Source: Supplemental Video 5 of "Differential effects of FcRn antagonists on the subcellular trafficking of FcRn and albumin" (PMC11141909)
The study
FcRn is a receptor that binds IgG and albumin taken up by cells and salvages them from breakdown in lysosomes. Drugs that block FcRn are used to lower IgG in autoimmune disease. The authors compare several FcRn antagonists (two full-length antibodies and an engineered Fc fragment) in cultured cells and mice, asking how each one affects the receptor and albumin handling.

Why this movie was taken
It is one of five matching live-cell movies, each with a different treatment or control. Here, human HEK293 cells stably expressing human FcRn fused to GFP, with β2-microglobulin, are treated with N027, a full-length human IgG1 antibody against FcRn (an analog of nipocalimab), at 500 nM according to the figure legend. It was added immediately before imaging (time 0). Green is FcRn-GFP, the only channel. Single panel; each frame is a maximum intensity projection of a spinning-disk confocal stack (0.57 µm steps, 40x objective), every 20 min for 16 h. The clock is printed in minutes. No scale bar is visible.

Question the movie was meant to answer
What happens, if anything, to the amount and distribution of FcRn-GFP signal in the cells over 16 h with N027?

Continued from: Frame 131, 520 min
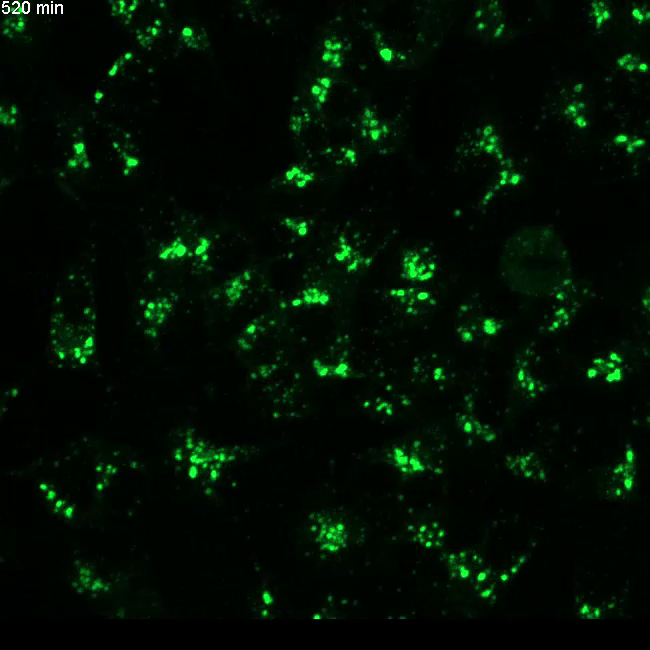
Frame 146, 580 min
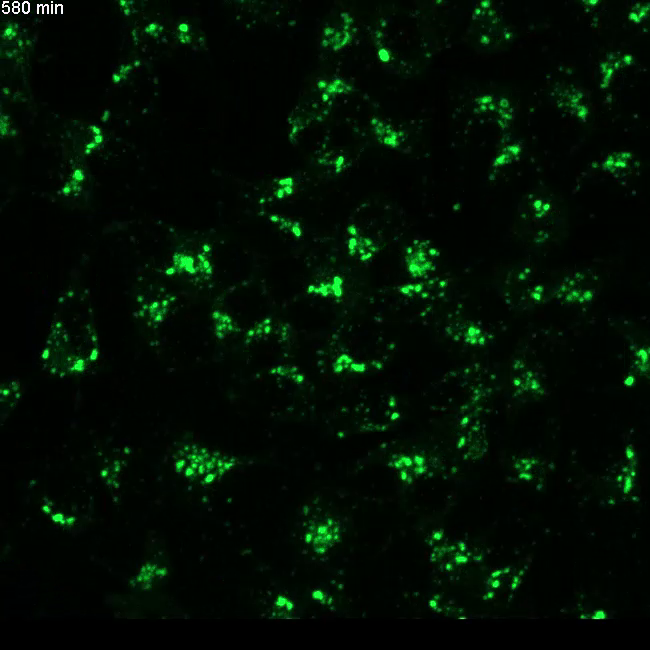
The round cell right of centre completes division, and its daughters rebuild their FcRn endosomes stepwise. At 540 min it is still round and hazy, with faint puncta but no slit. By 560 two separate cells lie on either side of the old slit's position, each filled with many small, scattered puncta. That geometry, with daughters separating perpendicular to the slit, strongly supports its being a metaphase plate. By 580 each daughter has fewer, brighter vesicles, drawn closer together especially in the upper one. Small endosomes are probably clustering and fusing as they move inward, so the large, bright endosomes can re-form from dispersed receptor with N027 in the medium.

Below the centre, one early daughter's puncta gather into a short row, while other vesicles nearby remain spread in an arc. To their right, a neighbouring group loosens into a long column of small puncta, perhaps spanning more than one cell. Elsewhere bright juxtanuclear pools persist, without a surface outline. Field-wide signal does not fall further in this interval, holding near 80% of its start.

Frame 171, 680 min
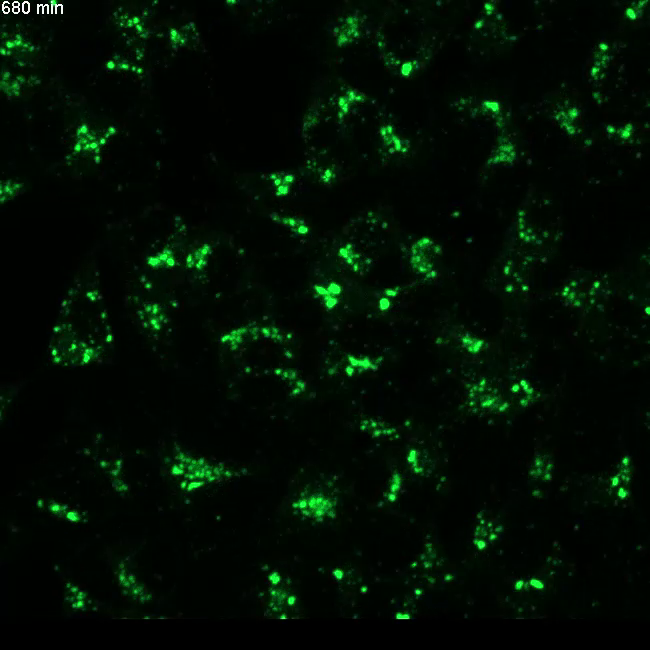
The cells spend this interval mostly rearranging retained FcRn endosomes. The only possible new mitosis is a hazy body cut off by the bottom edge at 580–600 min, replaced by bright vesicles by 620. Below the centre, the long column of small puncta draws into a broad cluster with brighter vesicles by 660 min, consistent with inward transport plus docking or fusion. The nearby cluster separates into two short bars by 640, and left of centre another splits into two groups. Without visible rounding first, these could be neighbouring cells moving apart or one pool dividing around a nucleus.

Two adjoining groups left of centre link into an arc, probably along a nuclear edge. The right-of-centre daughters loosen again into smaller puncta as they spread, so their regathering at 580 min was not a stable endpoint.

Near the centre, a clump resolves into three large round endosomes, while a neighbouring row shortens into two large bodies. Past 11 hours, N027-treated cells keep large, mobile FcRn endosomes, with no surface outline. Field-wide signal stays near 80% of its start, so any loss is slow or partly offset by synthesis.

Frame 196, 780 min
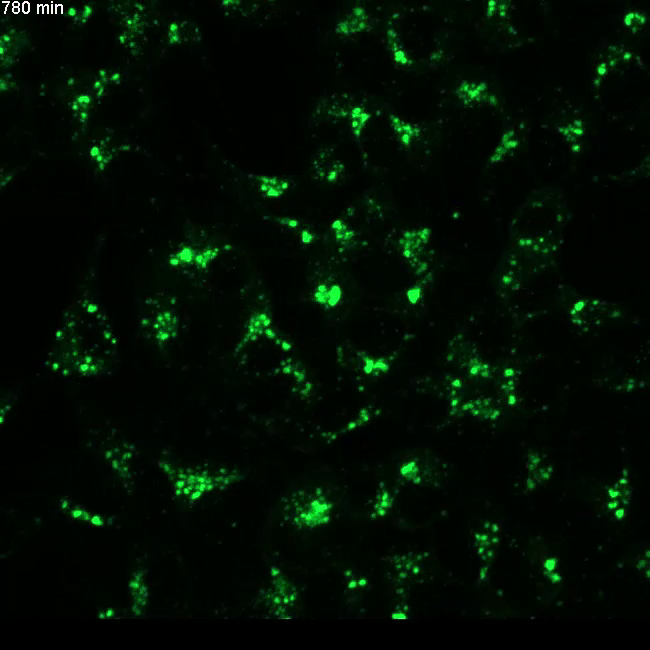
The cells keep their FcRn in large endosomes and spend this interval regrouping them, again without a clear new mitotic body. Near the centre, the three large round endosomes draw back into one bright clump by 720 min, so their separation at 680 was reversible. In the neighbouring cell, two large bodies become one by about 740 and stay that way to 780, which makes fusion plausible, though tight docking could look the same.

Left of centre, an arc of endosomes folds into a compact cluster with a trailing string, and below the centre another group stretches into a slanted file. Both probably follow changes in cell or nuclear shape and movement along microtubules. At lower right, two groups rearrange into a ring around a dark area.

The right-of-centre daughters still carry mostly small, sparse puncta over three hours after separating, perhaps because each is spread thin and inherited only part of the pool. Thirteen hours into N027, there is no surface outline, but field-wide signal slips from about 79% to 74% of its start, while cells in medium alone hold about 93%. A modest net loss of FcRn is therefore likely.

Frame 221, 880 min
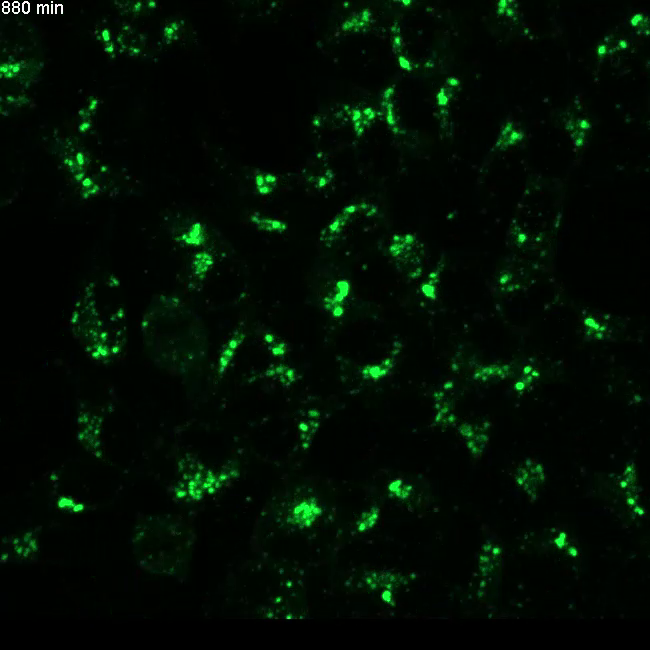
Two more cells disperse their FcRn endosomes and round up, probably for mitosis, so the population still appears to be cycling more than 14 hours into N027. The cell left of centre keeps its cluster at 820 min, shows sparse puncta in a faint haze by 840, and is a broad, hazy body by 860. A lower-left cell goes from grainy vesicles at 840 to a round haze by 860. Neither has regathered, so division is unconfirmed.

The lower-right ring opens by 820 into an upper row and lower groups that stay apart, so it probably spanned neighbouring cells rather than enclosing one nucleus. Left of centre, an arched cluster similarly parts into a bar and a separate group. Near the centre, the possibly fused body stays the largest in its cell, but a smaller body sits beside it from 800 min onward, so fusion remains undecided.

The earlier daughters now each carry a brighter endosome among small puncta, suggesting slow reconcentration. Elsewhere bright endosomes persist, without a surface outline. Field-wide signal changes little, at about 73% of its start.

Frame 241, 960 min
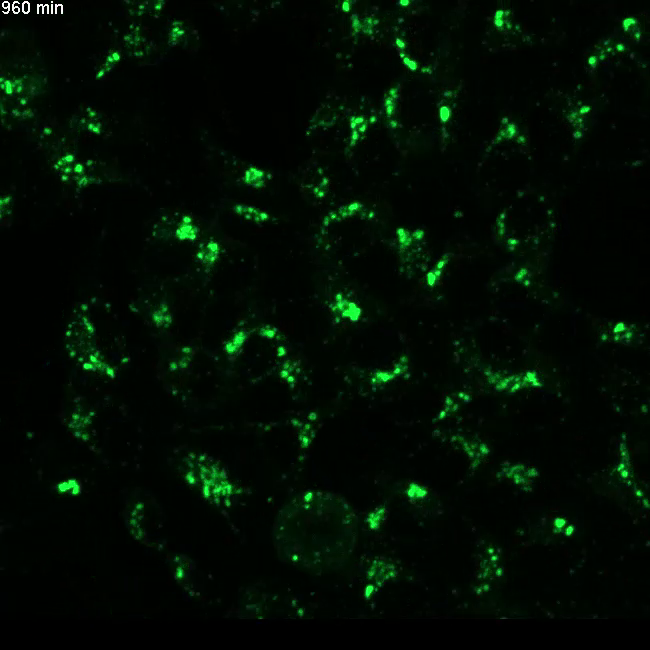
Both cells suspected of entering mitosis at 880 min appear to divide, each rebuilding its FcRn endosomes as two groups. The cell left of centre does so by 900 min and the lower-left cell by 920. Another cell, near the bottom centre, takes the opposite course: its compact cluster breaks into a few vesicles by 920, and by 960 it is a large, round, hazy body with sparse puncta. It is probably entering mitosis, but its division is not seen.

Left of centre, the bar and separate group rejoin into an arc around one dark, probably nuclear, area, so their parting was reversible. Near the centre, the possibly fused body becomes a row of two or three bodies by 900–960, which weakens the case for stable fusion. One right-of-centre daughter now has puncta around its nucleus.

At 16 hours, N027-treated cells still hold FcRn in bright juxtanuclear endosomes, more coarsely clustered than at time 0, without clear surface accumulation. Field-wide signal has fallen to about 72% of its start, while cells in medium alone or with wild-type Fc end near their starting level. That fits retention of most antibody-bound receptor with slow, partial net loss, although the loss per cell is not measured here.

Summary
FcRn works inside these HEK293 cells, on endosomes. It is known to bind IgG and albumin at acidic pH there, carry them away from lysosomes and release them at the surface. At 0 min, FcRn-GFP filled crowded vesicles beside the nucleus, with many small peripheral puncta. By 40 min after N027 addition, most cells had gathered it into fewer, larger or tightly clustered endosomes, nearing a plateau by 60–100 min. Antibody crosslinking that slows exit into recycling tubules may explain this, but the movie does not show the antibody or recycling. For the remaining 14 hours the endosomes kept moving, aligning and separating, so much of the clustering was reversible. From about 80 min, cells rounded up asynchronously, dispersed the receptor into haze and small puncta, then rebuilt bright endosomes, often in two groups. The clearest divisions carried dark, plate-like slits at 300–340 and 500–520 min. From about 260 min, total signal in the field drifted down slowly, yet at 960 min most cells still held bright FcRn endosomes beside the nucleus.

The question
Distribution: FcRn-GFP stays intracellular and shifts from many small vesicles to fewer, coarser endosomes (0 versus 40 and 180 min), which persist at 340, 520 and 960 min. Cells in medium alone or with wild-type Fc do not coarsen early; their bright share falls by half in 40 min. N027 is therefore the likely cause. No continuous plasma-membrane outline is resolved, though a small surface pool could be missed.

Amount: signal summed over the field stays near 96% of its start to 240 min, then falls to about 84% at 340, 78% at 520 and 72% at 960 min. Medium alone dips to about 83% near 5–6 h but ends near its start, and wild-type Fc stays within about 7% of its start. The other antibody, HL161BK, clusters FcRn and then falls to about 20% by 8 h. N027 therefore looks like retention with a modest, slow net loss, not rapid clearance. These are single fields, not per-cell values: cells divide and move, bright bodies saturate, and synthesis can mask degradation.

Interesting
First, cells disperse bright FcRn endosomes at apparent mitosis and often rebuild them within 20–40 min, though the daughters seen at 560 min kept small puncta for hours. Round, hazy cells also appear in medium alone, so rounding and dispersal need no drug. Inherited receptor probably regathers by inward transport, with unequal inheritance or spreading delaying some daughters. I am fairly confident of the divisions, less so of the mechanism. DNA and centrosome markers, photoconvertible FcRn and dynein inhibition would test it.

Second, clustering and loss come apart. The engineered Fc fragment ARGX-113 also coarsens FcRn without lowering field signal, N027 lowers it modestly and HL161BK strongly. Coarsening therefore does not by itself commit FcRn to degradation. Crosslinking can redirect other receptors to lysosomes (PMC4700114), so binding geometry may matter; confidence in the contrast is moderate, in the cause low. LAMP1 colocalization, lysosomal inhibitors and monovalent Fab versus full antibody would test it. One apparent fusion at 740 min became a row of bodies by 900–960, so docking may dominate the clustering.

Third, a few cells keep dense small puncta for hours (right side, 180 min). Expression level or antibody uptake may set the response; confidence is moderate for the variation, low for the cause. Labelled N027 tracked against each cell's starting GFP would test this.

